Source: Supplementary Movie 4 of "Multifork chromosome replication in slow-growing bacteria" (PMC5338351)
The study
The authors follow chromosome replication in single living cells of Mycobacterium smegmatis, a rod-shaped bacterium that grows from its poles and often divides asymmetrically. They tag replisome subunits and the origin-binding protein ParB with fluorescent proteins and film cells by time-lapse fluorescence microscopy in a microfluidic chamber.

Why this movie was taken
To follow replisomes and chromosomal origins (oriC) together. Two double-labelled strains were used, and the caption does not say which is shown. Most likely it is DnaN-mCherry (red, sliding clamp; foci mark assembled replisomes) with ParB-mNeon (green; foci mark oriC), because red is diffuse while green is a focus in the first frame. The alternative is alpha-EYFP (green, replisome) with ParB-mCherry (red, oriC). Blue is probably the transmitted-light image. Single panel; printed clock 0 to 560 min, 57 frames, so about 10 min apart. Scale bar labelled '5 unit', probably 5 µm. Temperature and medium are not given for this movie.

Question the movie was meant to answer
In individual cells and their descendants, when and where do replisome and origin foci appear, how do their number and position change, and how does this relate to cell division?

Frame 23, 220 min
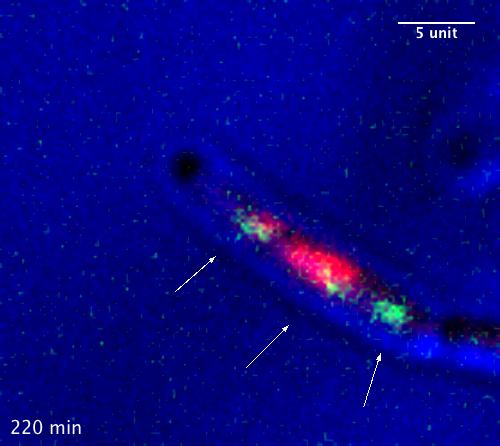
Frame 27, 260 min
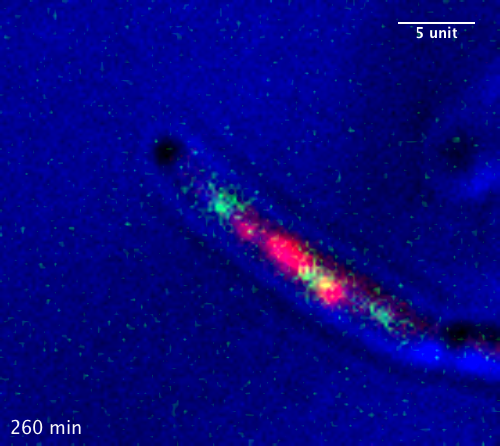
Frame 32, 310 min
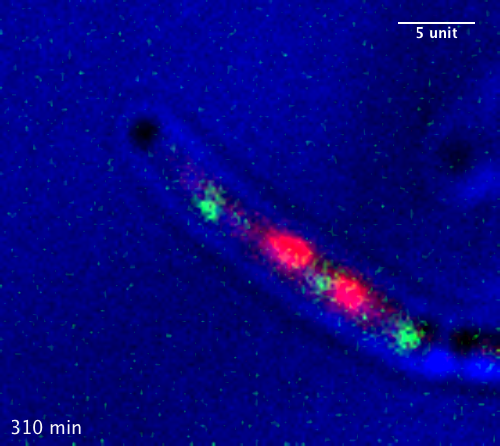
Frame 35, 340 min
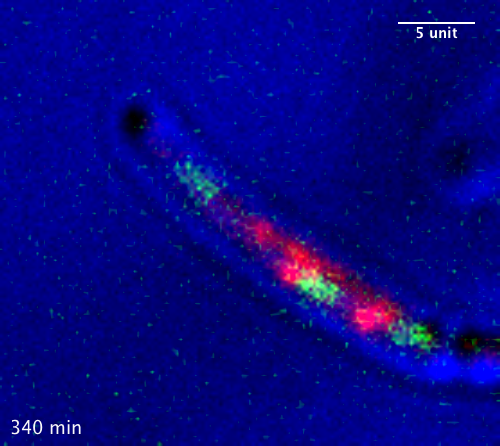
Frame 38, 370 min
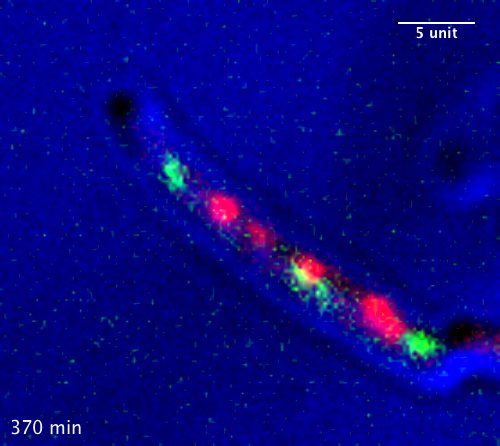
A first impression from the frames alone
Order of foci and break position fit one chromosome recopied early, with unequal inheritance of replication state. Seen: from about 380 min the order is origin, DnaN, origin, DnaN, origin. The break then forms between the pole-side DnaN territory and middle ParB, leaving two origin regions on one side and three on the other. Inference: the pole-side DnaN cluster may be first-round forks still joining the two chromosomes, and the distal cluster a second round confined to the distal chromosome. The break would then separate complete chromosome units, and the daughters would inherit different numbers of origins and overlapping rounds. This could be a source of daughter heterogeneity. It competes with the earlier reading that both chromosomes were recopied.

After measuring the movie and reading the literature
Uneven chromosome inheritance after early recopying, already published
In this bacterium one of the two new chromosome copies appears to start being copied again early, so the two daughters seem to inherit different stages of copying; the source paper already reports this for the very same cell.

What cannot be tested comes first. There is no terminus label, DnaN is clipped, and no septum is visible before clock 500. Which DnaN cluster joins which chromosome, and what each side held when it closed, are therefore inferred. All this is one cell, plus one of two cells followed in movie 5.

A mycobacterial cell normally copies its chromosome once, sends the two origins apart and divides. Here the origin duplicates by clock 150. At 190 only the distal sister splits again while DnaN is still present. By 300-310 the order from the pole is origin, DnaN, origin, DnaN, origin. At 460 the pole-side DnaN cluster collapses. New DnaN appears on the distal origin at 460 and the pole-side origin at 470, and both are split by 480. A septum is visible from 500 between the pole-side DnaN territory and the middle origin. Order and break position are confirmed. Two origins against three is seen too, but only after these fresh initiations; before them there was one pole-side region and two distal ones.

The reader's topology remains my preferred reading, at 0.7. Several measurements cut against it. Pole-side DnaN rearranges at 370. Treated as one round it lasts 155 min at 5 min per frame, above the reported 120, whereas an end at 370 would give 115. The pole-side origin scores as a close pair in 5 of 9 frames at 370-450, against 0 of 9 for the distal one. However, the same fit scores a pair in 4 of 14 frames of the unsplit origin, so that does not show an earlier duplication, nor exclude one.

In movie 5 the lower cell repeats the three-origin pattern and the upper cell shows the canonical one. I could not locate its septum in time, so its one-against-two inheritance rests on the authors' outline. Movies 1-3 lack an origin label.

The source paper reports the idea outright: one sister origin usually re-duplicates, daughters usually receive one and two ParB complexes, and one inherits a complete chromosome, the other partially replicated ones. Fig. 2a draws it and Fig. 2c shows this same cell, outlined as divided at movie frame 47. A review already raises gene dosage from multifork replication as a source of heterogeneity.

A practical caution: eight of eight Fig. 2c panels fit 5 min per frame, while the clock and caption say 10. Which is right is not settled by the movie.

What is left is that both future daughters fired within one frame of each other, in one cell. That could be chance, so interest is low.

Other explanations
1) Both sisters recopied before division (O1 re-fired near clock 370). For: bright DnaN nearer O1 at 370; O2-adjacent DnaN gone by 380; first-round length would be 115 min, closer to 120; O1 scores as a pair in 5 of 9 frames at 370-450, O3 in 0 of 9. Against: the unsplit-origin control also scores 4 of 14 and O1's own earlier frames 5 of 16; O1's lobes stay at or below about 32 px for 8 frames, while known splits reached 80 px (first, by 160), 67 (second, by 220), 90 (O1, at 480) and 80 (O3, by 500). The margin is smaller than it looks, since the second split fell to 33 px and O3's began at 35 px. Summed red does not dip at 370. Likelihood 0.22.
2) Splitting and merging forks of one round cause the 370 rearrangement: compatible with the main reading; the paper cites such dynamics. Not separable here.
3) Lingering clamps or repair foci: Fig. 1 has DnaN outlasting alpha by at most 10 min, too short to explain D1 or D2. 0.05.
4) Projection or channel artefact: order persists for many frames and recurs in a strain with swapped labels. 0.03.

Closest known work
PMC5338351 (opened, source): same cell, topology and unequal inheritance. Left over: only the five-origin state after frame 48 and near-synchronous firing on both sides, one cell. PMC5871693 (opened, passages read): review; reports ParB re-splitting before division at 0%, 11% and 75% in different studies, not seen with a FROS-ori reporter, and suggests gene dosage from multifork replication adds heterogeneity; no data on this cell. PMC5461407 (opened, passages read): C. glutamicum overlaps rounds but both origins initiate together. PMC6007833 (search abstract only, not opened): ParA/ParB dynamics in M. smegmatis.

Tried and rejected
Automatic pole tracking failed after clock 500 (replaced by manual tips). Cubic axis missed pole-side foci after 480 (quartic used). Diffuse red on each side as a test of compartment closure was uninformative. DnaN intensity as fork number rejected: red is clipped. One-Gaussian widths suggested O1 was broader than O3 at 390-460 (31-47 against 20-31 px), but the two-Gaussian control did not separate O1 from an unsplit origin. Movie 5 septum search in transmitted light failed in frames 12-22. The '5 unit' bar was not used for microns.

